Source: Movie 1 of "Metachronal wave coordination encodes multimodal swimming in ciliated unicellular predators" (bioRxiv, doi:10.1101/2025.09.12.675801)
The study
The authors film Didinium nasutum, a single-celled predatory ciliate with a nearly spherical body (about 120 µm long) and two rings of cilia. They combine high-speed imaging of cilia, long-term tracking of cells and a hydrodynamic model to ask how ciliary beating relates to swimming.

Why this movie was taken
It introduces the swimming behaviour of untreated cells at low magnification. Cells were washed and put in cereal grass medium; for motility imaging the methods describe round chambers (1.5 cm wide, 3 mm high) holding one to three cells, under a dissection microscope. Raspberry Pi camera, 30 frames per second, described as shown in real time; the background was subtracted with a Gaussian filter. No fluorescent marker: grey-scale, bright objects on black. The paper does not identify the smaller, dimmer specks. Single panel; text at bottom left gives the authors' name for the behaviour and changes during the file, so it may join several clips. Scale bar 1 mm. No clock is visible in the frames supplied.

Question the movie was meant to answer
How do freely swimming cells move, and does their motion change over time?

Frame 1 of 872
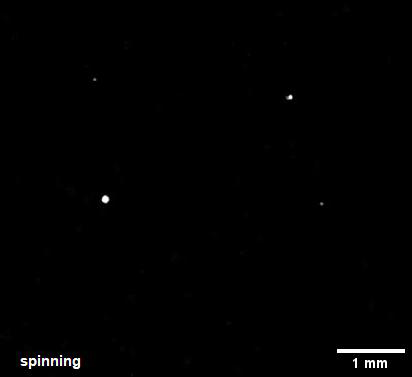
Didinium nasutum is a single-celled hunter that drives its nearly spherical body with two rings of cilia, one around the front and one around the middle. Dynein motors bend each cilium, and because the strokes are slanted to the body axis, the rings would be expected to give both thrust and torque, so the cell rolls as it advances. At this size viscosity dominates and there is practically no coasting, so path and speed follow the beat almost instant by instant. In other ciliates such as Paramecium, membrane voltage and calcium entry set beat direction; a similar control is likely here. For a predator known to feed on Paramecium by chance collision, switching between travelling and turning in place would change how much water it searches.

The experiment asks whether untreated cells change how they move over time. The largest bright body, about 0.11 mm across, fits one Didinium. The authors label its state "spinning", presumably rotation with little net travel, but a single frame cannot confirm this: the cell looks round, and neither its cilia nor its front end is resolved. The smaller compact body and the two dim specks are unidentified; whether they move by themselves will help to tell cells from passive particles.

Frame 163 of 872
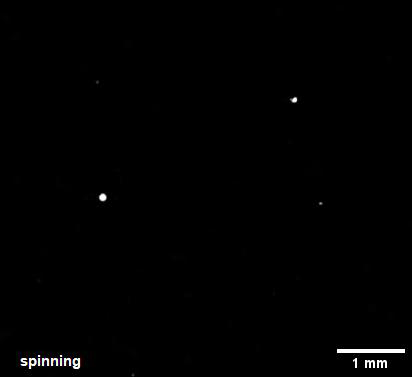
The Didinium holds its place, probably spinning with its body axis close to the line of sight. For about 5 s its centre stays within some 20 µm, circling always in the same sense, then it slips about 45 µm in the last third of a second. Its outline is nearly round, but three times, about 2.3 and 1.5 s apart, one pole briefly juts out toward the same side, as if a tilted cell nods once per turn. A Didinium spinning end-on in another of the authors' movies turns once in about 1.9 s, so the timing fits. The steady circling makes a motionless cell unlikely, though surface marks that would prove the spin are not resolved.

Didinium often spins with its front end against a surface. If that is so here, the cilia keep supplying torque while the wall blocks forward thrust, so no cancelling of forces between the rings is needed. Contact with a wall is not visible.

The smaller body creeps steadily at about 14 µm/s without circling, and the fading upper speck drifts roughly the same way, while the other speck is almost still. They are probably passive particles in a slow, uneven flow. The cell's slip is over ten times faster than this drift, so the cell probably drove it itself.

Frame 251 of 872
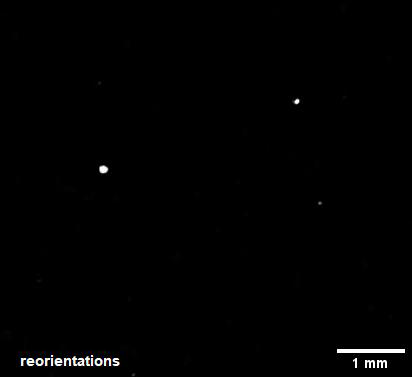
The Didinium stops holding its place and begins to travel in curved runs, the state the authors label "reorientations". For the first 1.5 s it stays near its new spot and its pole nods out once more. Then its outline lengthens from nearly round to clearly oval along its heading, and it leaves at 0.6–0.7 mm/s (about five body lengths per second). This is what a cell spinning end-on would show if it tipped over to lie in the plane of view, so its thrust could carry it sideways.

The run bends steadily one way through about 130–150° in a second, slowing to a near stop. The cell then leaves in almost the opposite direction, reaching 0.5 mm/s, and turns again by the end. Its outline is too round at the stop to tell whether the body turned or the cilia reversed their push. In all it covers about 0.7 mm of path but ends only 0.4 mm away.

The passive-looking smaller body keeps creeping at about 15 µm/s, so flow cannot explain this movement, and its unbroken drift argues for one cell switching state rather than a cut between clips. A voltage or calcium change could be the trigger, but none is measured here. Such turns could help a collision-dependent hunter search new water.

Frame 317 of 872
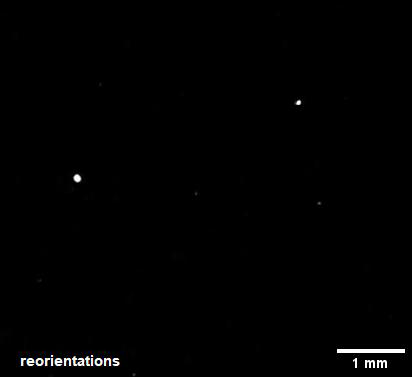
The Didinium keeps redirecting its ciliary thrust and once reverses it, so it covers about 0.8 mm of path in 2.2 s but ends only 0.4 mm from where it began. It first zigzags, its heading swinging by about 85° and then 130° while its speed pulses between 0.7 and 0.2 mm/s. It nearly stops for about a tenth of a second, then goes back along its own track, some 170° off its previous heading, at up to 0.5 mm/s. After another near stop it turns by about 100° and leaves at 0.4 mm/s. The smaller body still creeps at about 14 µm/s, so the cell itself produces these changes.

Through the reversal the oval outline stays clear and its long axis holds within a few degrees, so the cell does not turn around: it backs along its own axis. With no coasting, the net ciliary push must have flipped. Another of the authors' movies shows a Didinium swimming front first, stalling, then backing away rear first in the same posture. Here the front end is unresolved, so either leg could be the backward one. In Paramecium, calcium entry triggers such a reversal (PMC9946239), and a similar trigger is a guess here. The flip also rules out a steady helix as the whole explanation, although rolling may add to the zigzag.

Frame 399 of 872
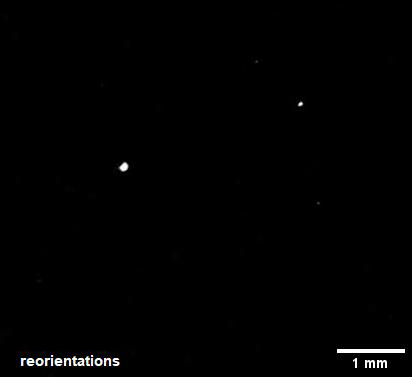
The Didinium reverses its thrust once more, and then mixes graded curves with pauses, so about 1.2 mm of path in 2.7 s carries it 0.7 mm away. It swims off at 0.6 mm/s on a tightening curve, slows, and nearly stops for about 0.2 s. It then heads back at about 0.8 mm/s, while its clearly oval outline turns by only some 10° across the stop. As before, this means the cilia flipped their net push rather than the body turning around. The smaller body still creeps at about 13 µm/s.

The next turns differ. After slowing to 0.15 mm/s and changing heading by about 60°, the cell bends smoothly through some 120° in 0.7 s while swimming at 0.4–0.7 mm/s. A graded curve at speed needs no reversal; a sustained imbalance around the ciliary rings, for example one side beating harder, could produce it. In a Paramecium model, weak stimuli also give large turns without backward swimming (PMC9946239), so abrupt and graded turns need not have separate controls.

The cell then stands almost still for about 0.3 s, its outline nearly round, before leaving on roughly its previous course at about 0.9 mm/s, the fastest step so far. The round outline suggests the axis tipped toward the line of sight, so part of this pause may be swimming up or down in the 3 mm deep chamber.

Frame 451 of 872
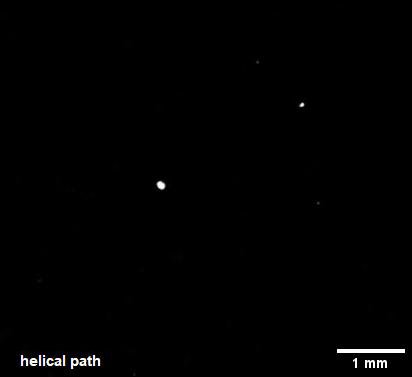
The Didinium is now swimming continuously on a curve that closes into a loop, as expected if the cell rolls while its thrust points off its rotation axis. It bends gently while covering about 0.4 mm at 0.5–0.75 mm/s, then bends the opposite way through a full turn in the last second or so, crossing its own path. The loop spans only about 0.10–0.15 mm, so it adds less than 0.1 mm of net progress. The oval outline changes orientation, consistent with the body axis turning along the path.

The authors switch their label to "helical path" with no jump in the cell's position. A constant beat with a small imbalance around the rings could produce such a helix without a new calcium signal at each turn. One loop does not prove it, and the initial opposite bend suggests the axis or beat was still shifting. Speed in this view falls smoothly to about 0.35 mm/s at the far side of the loop and recovers to 0.6 mm/s. A helix viewed nearly end-on would do this, because part of its motion is in depth.

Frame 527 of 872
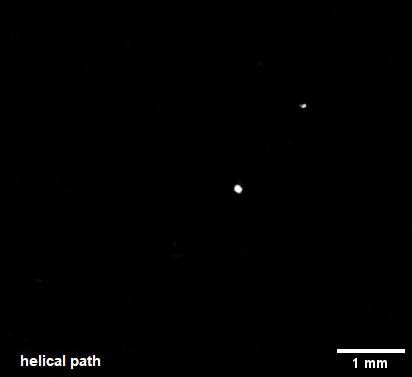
The Didinium settles into regular helical swimming, in which rolling turns a constant sideways bias in its thrust into a straight net course. It comes almost to rest at a sharp cusp, then swings from side to side in smooth waves of 0.12–0.2 mm, advancing about 1.1 mm along an almost straight axis in 2.5 s. Its speed in this view pulses from near zero at the cusp to 0.8 mm/s, dipping at each crest, while net progress is 0.45 mm/s.

Each swing takes about 0.8 s, and the last two advance about 0.4 mm each, against 0.2 mm between the loop and the cusp. The sequence from loop to cusp to open waves, at nearly constant width and timing, is what one helix would show if its axis tilted from near end-on to side-on, or if the cell gained axial thrust. A flat zigzag would not begin with a loop, although a flat looping path without depth could look the same. This strengthens the steady-helix reading: probably a maintained ciliary beat, slightly uneven around the rings, needs no fresh signal at each swing. The smaller body still creeps at about 12 µm/s, so flow is not carrying the cell.

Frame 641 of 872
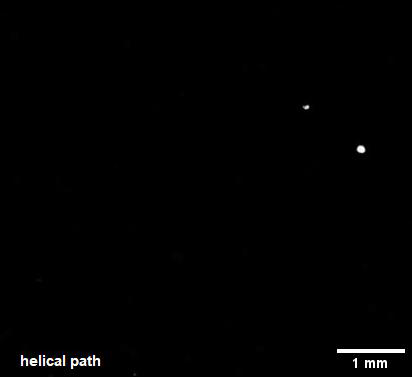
The Didinium first puts most of its ciliary thrust into forward travel, then loses progress, stops and turns back. It advances about 1.2 mm in the first 1.6 s on a nearly straight course, its speed pulsing between about 0.65 and 0.93 mm/s. The side-to-side swings do not vanish: the heading still sways by about 15° either way every 0.7–0.8 s, but the path strays only some 30 µm from its mean line. The same rolling rhythm continues in a narrower helix, as thrust better aligned with the roll axis would allow. The smaller body still creeps at about 12 µm/s, so changing flow is not the cause.

The cell then slows in pulses, dipping to about 0.15 mm/s. It makes one more wide swing and stands almost still for about 0.3 s. As this interval ends it leaves at 0.5 mm/s in nearly the opposite direction. Over the last 2 s its outline is nearly round, much as when it was spinning. The body axis has therefore probably tipped toward the line of sight, so part of the slowing is swimming up or down. It may have met the floor or the water surface before turning, but contact is not visible. A reversal of the ciliary push could also send it back; the round outline hides the axis needed to decide.

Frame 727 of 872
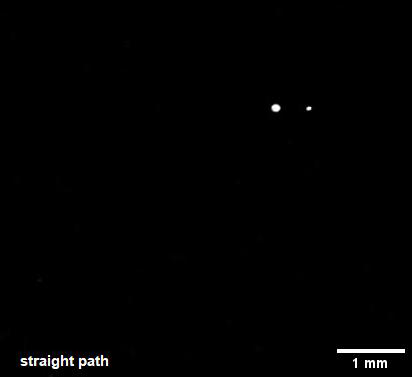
The Didinium recovers forward thrust on its new, nearly opposite course, and most of this interval is uneven, helix-like swimming. It covers about 1.9 mm of path for 1.4 mm of net progress in 2.9 s. It starts at about 0.8 mm/s for half a second with only slight bending, its outline lengthening again along the path. It then swings widely, its heading sweeping by about 55°, 150°, 120° and 80° in alternate directions. Its speed in this view pulses between 0.25 and 0.85 mm/s, lowest where the path turns most sharply.

The oval outline follows the swinging course, mostly within about 10°, where it is long enough to read. This suggests the whole body axis swings, as expected if rolling carries off-axis thrust around. These swings are wider, and at about 1 s slightly slower, than the earlier 0.8 s ones, so the sideways bias may be larger here, or the helix axis is still turning. A brief beat change at each turn could look similar.

The quick recovery shows the preceding stop was brief, and the lengthened outline fits a cell that has tipped back into the plane of view. The cell passes within about 0.3 mm of the smaller body, which keeps creeping at about 14 µm/s.

The authors' label becomes "straight path" without a jump in position, but sustained straight swimming is not yet shown here.

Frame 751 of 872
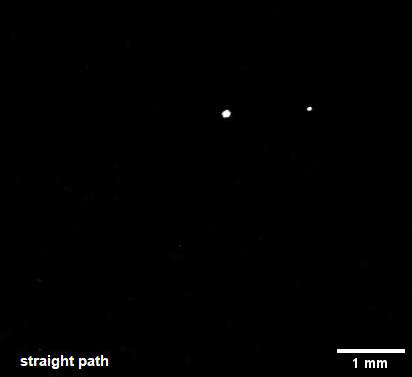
The Didinium now turns nearly all of its ciliary thrust into forward travel. It advances 0.73 mm in 0.8 s, at 0.85–1.0 mm/s (about eight body lengths per second), its fastest sustained run so far and within about 1–2% of a straight line. The smaller body barely moves.

The path still bows gently one way and then the other, by about 0.05 mm in total, as its heading swings about 20° one way and nearly 30° back. A low-amplitude helix would look like this, and the timing is close to the earlier 0.8 s, though barely one swing is seen. This fits the narrowed helix of the earlier fast run.

If the earlier helix was circular, the cell was already moving at roughly 0.7–0.9 mm/s along it. Much of the doubled net progress could therefore come from thrust lining up with the roll axis, probably through better-balanced rings, without much harder beating. A wavering beat or cell shape could also produce the slight bowing.

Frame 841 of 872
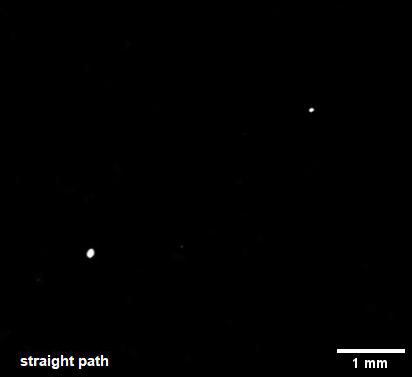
The Didinium sustains the fast, directed state for 3 s, keeping its ciliary thrust close to its line of travel. It covers about 2.9 mm of path with only 2% lost to bending, mostly at about 1.0 mm/s, while the smaller body creeps on at about 11 µm/s.

The run is not perfectly straight. Its heading keeps swaying by roughly 5–10° either way, with a full sway about every 0.75–0.8 s, close to the rhythm of the wide helix. The cell is thus probably still rolling on a narrow helix, with a smaller sideways bias rather than a different gait. A little before the middle of the run the mean course also shifts by about 20° and mostly keeps the new direction, without slowing, and the oval outline turns with it. A small imbalance around the rings could steer the cell this way, without the stop of the earlier reversals. About a second later its speed eases to 0.85 mm/s for half a second and then recovers, so this dip is not part of that turn.

The peak of about 1.05 mm/s exceeds my estimate for the wide helix, so stronger or faster beating may add to better alignment. The same cell that barely moved in 5.4 s now crosses nearly nine body lengths per second, so its motion clearly changes over time, apparently through its own ciliary output.

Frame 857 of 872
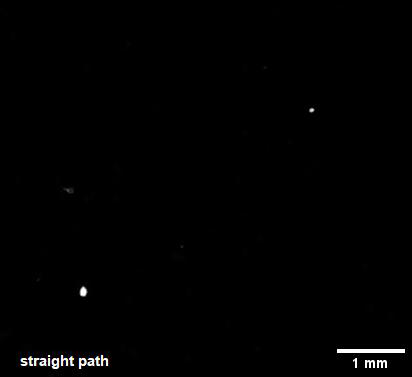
The Didinium keeps up its fast, directed swimming and its ciliary thrust stays close to the body axis. It advances about 0.58 mm in half a second, averaging 1.1 mm/s, so the earlier peak was not a passing burst. The smaller body barely moves.

In the first quarter-second the heading shifts by about 20°, then holds within a few degrees. The long axis of the body stays within about 5° of the path and the outline becomes more elongated, which suggests the cell lies more fully in the plane of view. A small steering correction would do this, as would part of a narrow helix. Half a second is shorter than the 0.8 s sway, so the two cannot be separated.

The trailing end looks narrower than the leading end. In Didinium the front is a flattened face bearing a cone-shaped proboscis, so backward swimming cannot be excluded from this alone. The spinning cell, however, also showed a point toward this same side of the field while going nowhere, so lighting may help to produce the taper. The smooth entry into this long run makes forward swimming more likely, and the blurred outline cannot settle it.

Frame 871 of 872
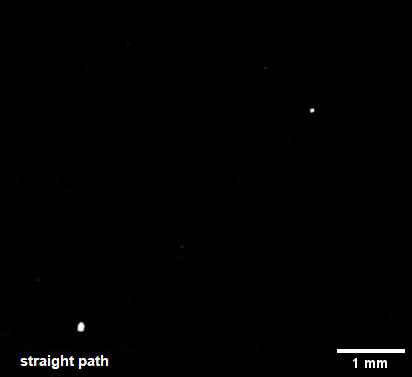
The Didinium sustains its fast, directed swimming to the end of the movie, so ciliary thrust stays nearly constant and close to the line of travel. It advances another 0.52 mm in 0.47 s at an even 1.1 mm/s, and its heading holds within a few degrees, without the earlier 20° shift. The smaller body barely moves.

The outline remains elongated along the path and narrower at the trailing end, but front and rear are still unresolved. Motion during an exposure could add to this length, yet the cell looked nearly as long when almost stopped during its reversals, and rounder at 0.95 mm/s at the start of this run. Body shape and tilt therefore explain most of it: the long axis now lies close to the plane of view.

Over the movie, one untreated cell went from almost no net travel, through reversals, turns and helical swimming, to this straight run. Changes in how the two rings share or direct their beat could explain that range, perhaps with stronger beating at the end, but the cilia themselves, and whatever triggers the switches, are not visible here.

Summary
Didinium swims by beating two rings of cilia. In viscous water it hardly coasts, so its path reflects net ciliary thrust almost instantly. If rolling carries off-axis thrust around, the path becomes a helix, and better alignment would straighten it.

Times assume 30 frames per second. For about 7 s the cell stayed within half a body length or so of its start, in the state labelled "spinning". Its outline was nearly round, its centre circled in one sense, and one pole nodded out every 1.5–2.3 s, as expected of a cell turning end-on, perhaps against a surface. From about 7 to 13 s it travelled in short runs with curves, pauses and near stops. At about 9.6 and 11.1 s it reversed along its own axis without turning its body, and it may have done so near 8 s too. From 13 to 17.5 s its path went from a loop through a cusp to regular waves with a period of about 0.8 s. It then ran faster with smaller swings, stopped near 21 s with a round outline, and turned back. From 24 to 29 s it swam nearly straight, reaching 1.1 mm/s. A smaller, apparently passive body crept at only 11–15 µm/s, so flow did not carry the cell.

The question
The cell's motion clearly changed over time: it held its place (frames 1–207), reversed and reoriented (209–399), swam in helix-like swings (399–527) and then swam fast and nearly straight (727–871). Its position did not jump when the labels changed, which argues for one cell switching states. The change was not a smooth progression, because faster running, a stop with a turn back, and wide swings came between frames 527 and 727.

The movie answers the question partly. It shows the range of movement in one cell, but not how common each state is, whether the order repeats, or what triggers a switch. Depth, surface contact and ciliary beating are not visible, so the helix and the spin remain inferences, though the path and outline support both.

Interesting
1. The wide swings (0.8–0.9 s) and the slight sways of the faster runs (0.7–0.8 s) share nearly one rhythm, although the wide swings near 22–24 s were slower, at about 1 s. The roll rate may stay nearly constant while the thrust angle changes. Confidence is moderate for the shared timing and low for the mechanism, since roll is not seen. Fast three-dimensional tracking of cells carrying a surface mark would test it.

2. The final 1.1 mm/s exceeded the 0.7–0.9 mm/s estimated along the wide helix, so stronger beating may add to better alignment. Confidence is low to moderate, because the estimate assumes a circular helix. Beat frequency and direction in both rings could be measured while tracking the same cell.

3. Turns came in different forms: reversals of about 160–180° with the body axis held (near 9.6 and 11.1 s), a smooth 120° curve at speed, and a 20° shift at full speed. These may be one graded control: in a Paramecium model, weak stimuli give large turns without backward swimming and stronger ones give reversal (PMC9946239). Confidence is moderate to high for the different forms and low for the mechanism. Calcium imaging, or lowering external calcium, could show whether both reversals and smooth curves depend on it.

